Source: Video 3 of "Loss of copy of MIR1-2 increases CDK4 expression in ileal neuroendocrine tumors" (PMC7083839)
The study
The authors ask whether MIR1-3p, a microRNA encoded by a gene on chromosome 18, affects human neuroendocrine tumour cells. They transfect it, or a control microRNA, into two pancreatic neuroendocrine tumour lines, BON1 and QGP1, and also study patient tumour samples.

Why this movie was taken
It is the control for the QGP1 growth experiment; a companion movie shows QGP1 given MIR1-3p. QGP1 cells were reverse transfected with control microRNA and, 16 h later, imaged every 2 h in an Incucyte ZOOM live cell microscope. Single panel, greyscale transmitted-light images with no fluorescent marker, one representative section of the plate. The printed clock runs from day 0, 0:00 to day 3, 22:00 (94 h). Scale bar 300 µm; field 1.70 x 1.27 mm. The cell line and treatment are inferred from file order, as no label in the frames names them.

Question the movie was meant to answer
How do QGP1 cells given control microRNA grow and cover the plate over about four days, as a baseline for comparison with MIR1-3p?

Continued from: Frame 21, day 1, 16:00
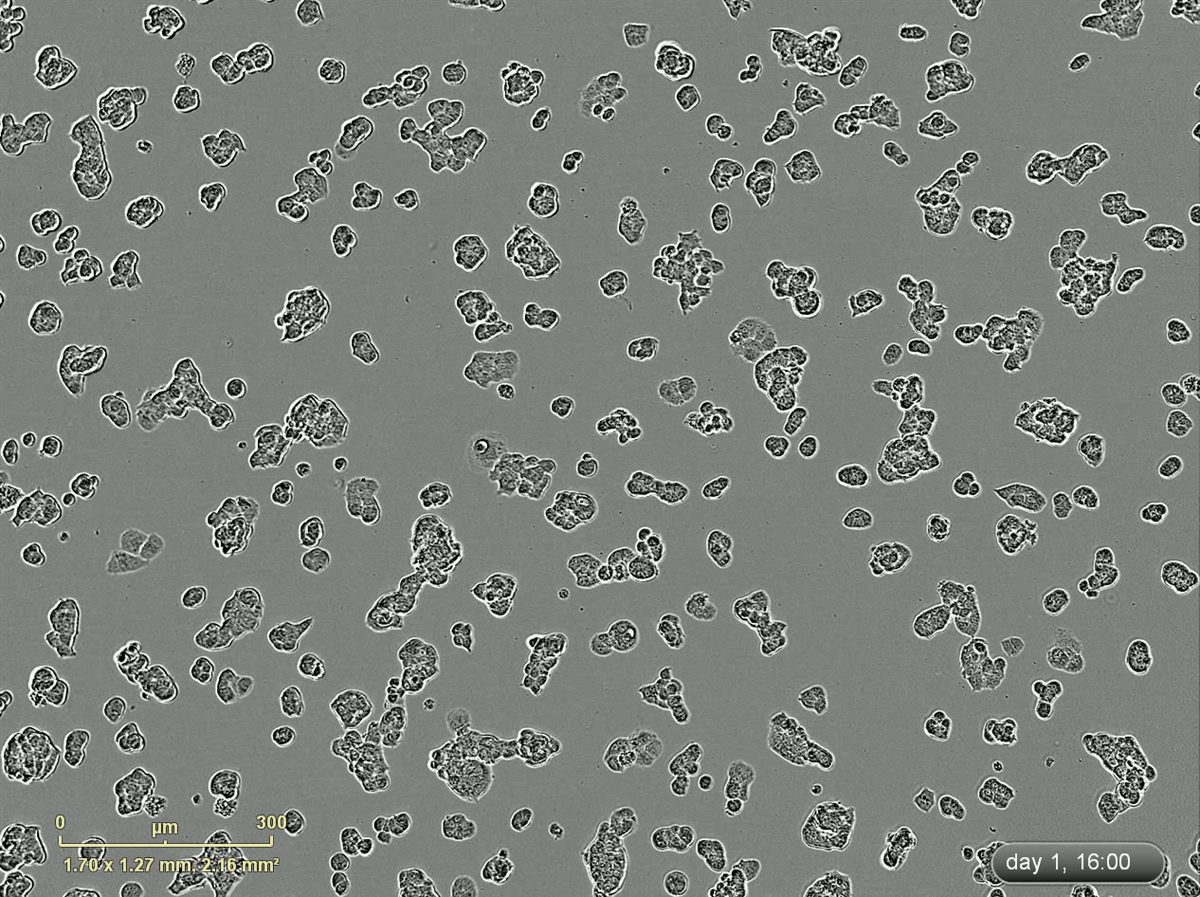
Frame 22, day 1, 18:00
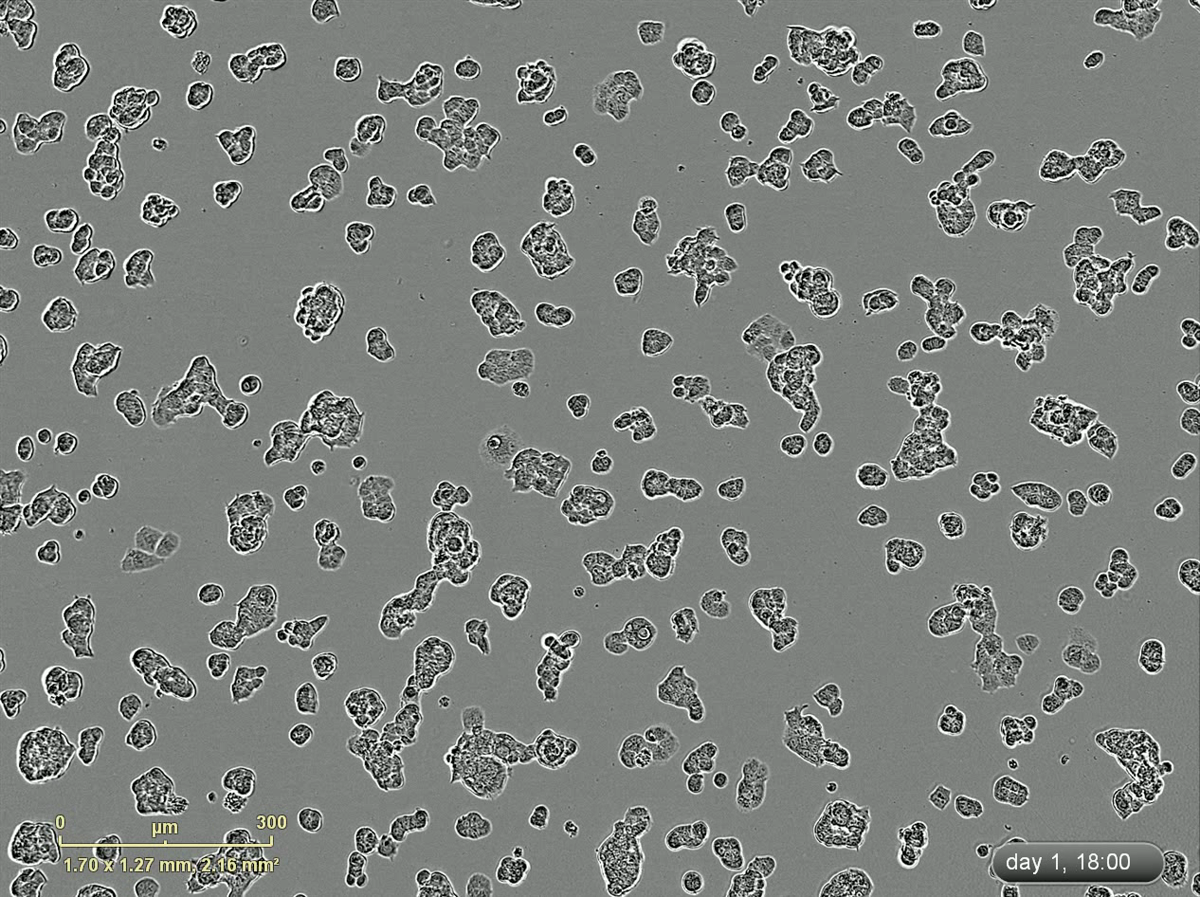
QGP1 islands are maturing their contacts and opening thin, jagged edges, while smaller groups still switch between compacted and lobed states. Where a knot of small round cells had linked a polygonal island to its neighbour, a smooth, curved neck now spans the gap, as expected if junctions widen and cortical tension straightens the free edge. The same island has fine spikes around its outer rim, probably new protrusions or fibres left by retraction. A nearby branched island also smooths its beaded underside, and one of its ends stays thin.

Flattening gains ground in two other groups: a lobed cluster becomes an angular, arrow-shaped patch, and a knobbly flat group smooths into a thin sheet. Two close pairs touch, and a long island meets the cluster above it, though that island is now beaded. A flat doublet also breaks into lobes, so rounding or division continues. Two blebbed bodies persist beside healthy-looking neighbours, supporting apoptosis. Plastic remains plentiful.

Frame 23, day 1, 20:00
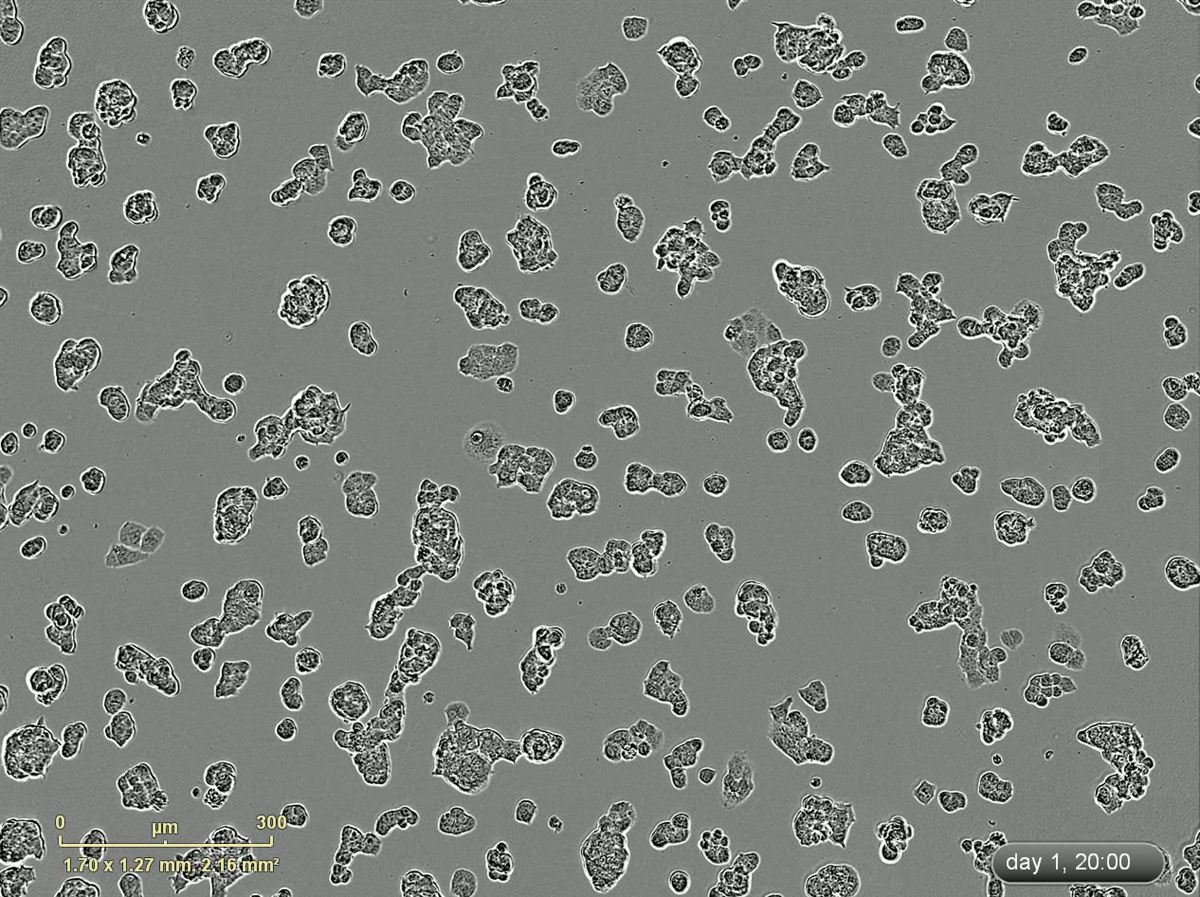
QGP1 groups keep linking into longer islands while their members switch between compacted and rounded states. A cell pair attaches to the end of a neighbouring two-part chain, and several groups that lay side by side, including a large island and its angular neighbour, now touch or join, so adhesion still reduces the number of separate bodies faster than open plastic fills.

Compaction is clearest in an island that was half thin sheet, half thick lobes: it now has one smooth, continuous outline, probably because junctions widened and cortical tension rounded its edge. A nearby lobed patch likewise smooths into a polygon. The opposite happens where one end of an elongated group breaks into separate round cells while its other end stays thin, and where a faint flat patch gains bright-rimmed rounded cells. Mitotic rounding or contraction could explain both.

The smooth neck I called maturing at 18:00 now contains rounded cells, so that smoothing was reversible although the link holds. The two blebbed bodies and the flat three-cell patch persist.

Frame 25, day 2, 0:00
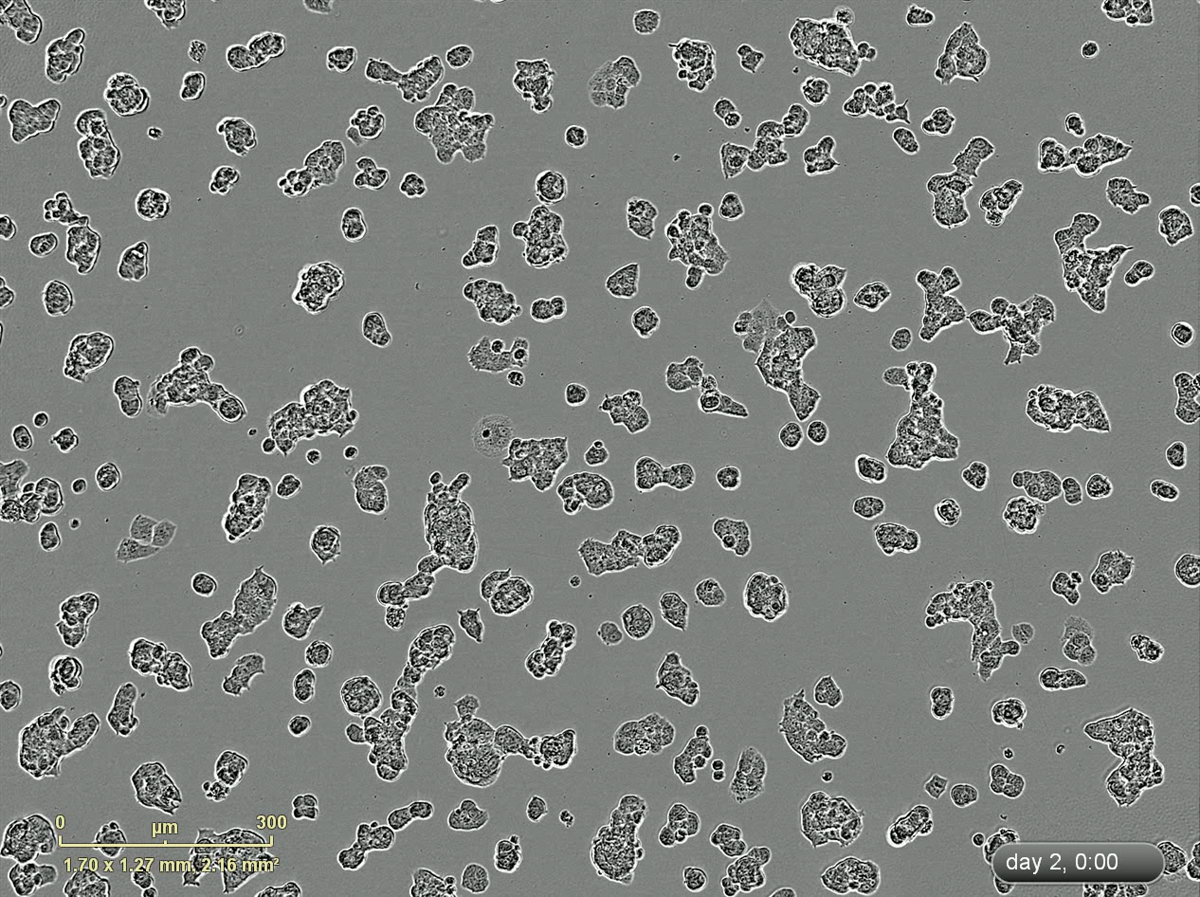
QGP1 islands are turning loose contacts into broad junctions. An island pair joined by a narrow waist above the thin three-cell patch becomes one wide mass by day 2, 0:00. A large round island meets its oval neighbour by 22:00 and stays attached, and two small groups above them fuse into a single elongated body. Elsewhere a six-lobed cluster smooths into a two-lobed one and a lobed column rounds up. Spreading cadherin contacts under cortical tension probably drive both kinds of change, so fewer visible lobes need not mean lost cells.

The flat cell loses its round inclusion: the bright vacuole-like ring, present for about 22 h, collapses between 20:00 and 22:00 and leaves a small dense dot while the cell stays broadly spread. In other carcinoma lines an engulfed cell is degraded to a dense remnant and its host flattens again [PMC5624876], which would fit, though a discharged vacuole could look similar.

Spreading remains mixed: a two-part island puts out a sharp tip, while a flat patch near mid-population regains thick, rounded cells. The smooth tail of a long chain splits into small bodies, one knobbly, through division or early death. One persistent blebbed body sinks into its cluster's edge; the other stays distinct. Plastic remains plentiful.

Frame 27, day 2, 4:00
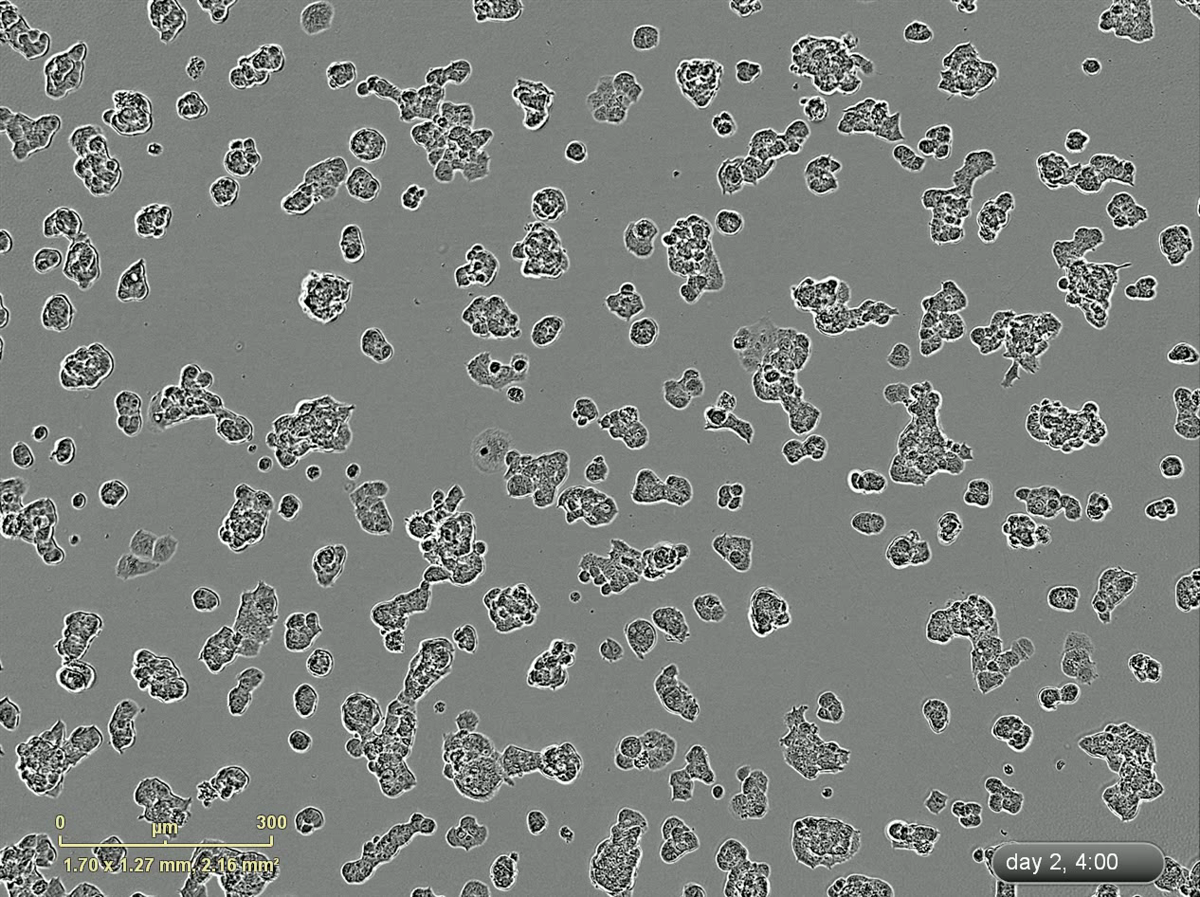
QGP1 groups keep gaining size through contact, including between single cells. Two separate round cells above mid-population meet by 2:00 and stay as a doublet, so doublets cannot all be read as fresh divisions. A large lobed island likewise captures the oval group beside it by 2:00, and higher up a forked chain, an oval group and a large island join into one branched island. A rounded island also broadens its contact with the long chain next to it.

Rounding and compaction still alternate within hours. A wedge-shaped group breaks into round lobes at 2:00, then is smoother and compact by 4:00, which would fit mitotic rounding or a passing contraction. A lone round body becomes a quartet with little added footprint, so division there is likely but unproven.

The tail that had split into small bodies at day 2, 0:00 largely smooths again, so widespread death there is unlikely. The blebbed body that had sunk into its cluster stands out again at the edge by 2:00, so it was held rather than cleared. The repeatedly beaded bridge also smooths. The flat three-cell patch persists, the flat cell that lost its inclusion keeps only the dense dot, and plastic remains plentiful.

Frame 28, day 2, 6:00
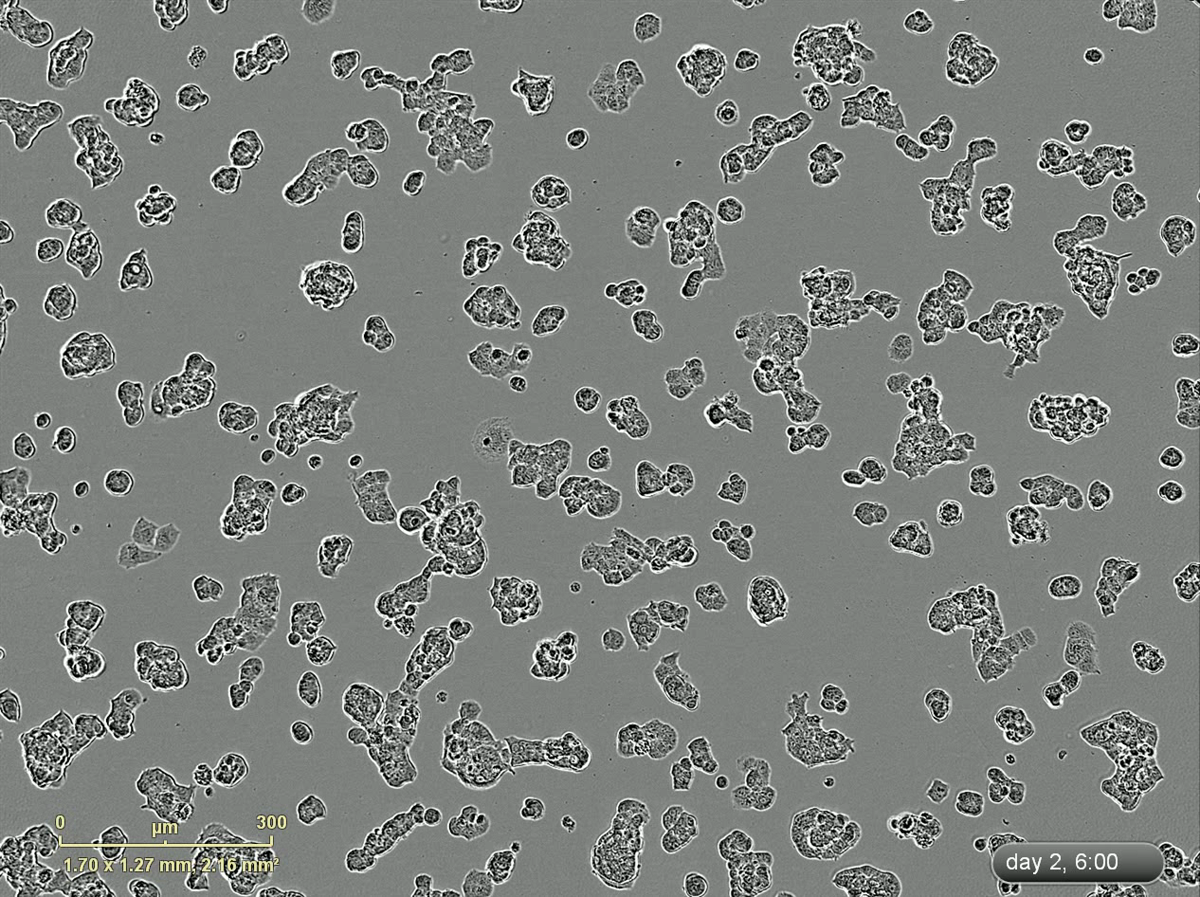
QGP1 contacts prove reversible: an island left of mid-population, linked to an oval group by a thin neck at 4:00, has lost that neck by 6:00. The island draws into a compact mass and the oval group rounds up across a clear gap. Probably actomyosin contraction pulled harder than the few junctions in the neck could hold, so my account of islands growing by fusion needs qualifying: weak links can also fail.

Adhesion still wins elsewhere. A lobed quartet below reaches the round cell beside it, and a small group joins the end of an elongated island near the top. Several islands trade lobes for smooth or angular margins, including one near the left edge that becomes three-armed and a large island at lower right, consistent with compaction plus some spreading.

A lone round body and a nearby doublet each gain a lobe, so division is possible there. The flat three-cell patch persists, as does the dense dot in the flat cell that lost its inclusion, and plastic remains plentiful.

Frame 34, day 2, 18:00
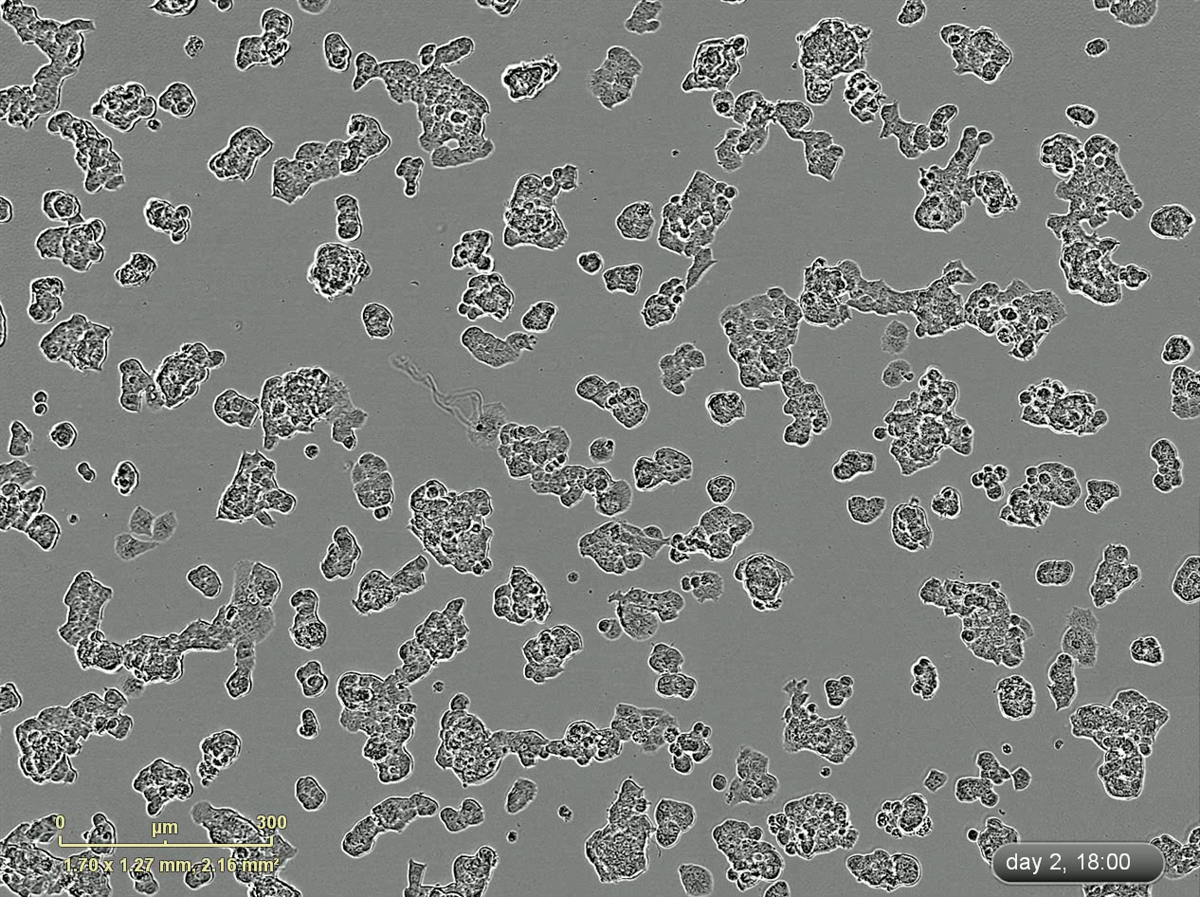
QGP1 islands are linking into chains several hundred micrometres long, so contact is outpacing the filling of free plastic. Three islands right of mid-population meet end to end by about 14:00 and stay joined, as do the groups forming a curved chain at lower left. Another row extends along the bottom, and two groups near the right edge become one branched island. The forked cluster near the top fills most of its gaps into a broad, flatter sheet, probably through junction spreading, substrate grip and some division.

Tension also tests these links. The central island and its neighbour below draw their link into a narrow neck that parts between 16:00 and 18:00; a stretched bridge higher up thins by 14:00 and has apparently failed by 18:00, leaving a pointed remnant. Contraction or cell crawling could exceed the adhesion there.

The long wavy strand beside the flat cell with the dense dot appears only at 18:00; it is probably a drifting fibre, not a neurite-like process. The flat three-cell patch keeps its three cells, but a cleft now opens between one of them and the other two, so even these quiet cells are losing junction. Free plastic remains plentiful.

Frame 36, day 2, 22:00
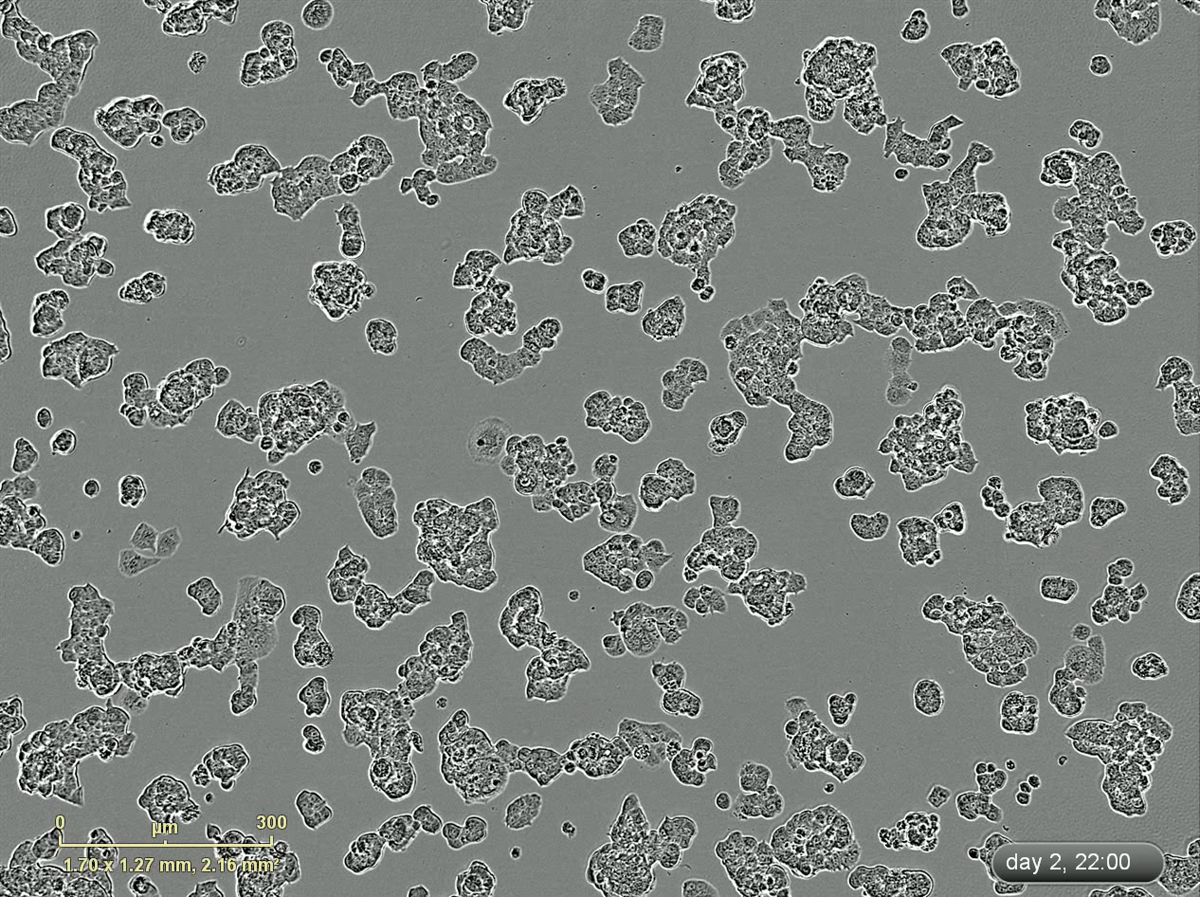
QGP1 islands are exchanging partners as contacts form and fail. Two mid-population islands approach by 20:00 and share a beaded waist by 22:00; just left of them, two groups join into a V-shaped chain. An island to their right loses the thin, pointed link to its left-hand neighbour but gains contact with the island below. Protrusion and cadherin adhesion could make new joins while actomyosin tension breaks weak ones. The pointed remnant of the bridge lost by 18:00 shortens into a knobbly stalk on a rounder island, as expected of recoil or retraction once the link is gone.

Substrate spreading also advances: the right end of the long chain gains a thin fringe, and two faint flat patches beneath it link into a column. Elsewhere lobes multiply with little added footprint, so division remains unproven.

The wavy strand is gone by 20:00, supporting a drifting fibre, while the flat cell beside it stays broadly spread with only its dense dot. The flat three-cell patch persists, and free plastic remains plentiful.

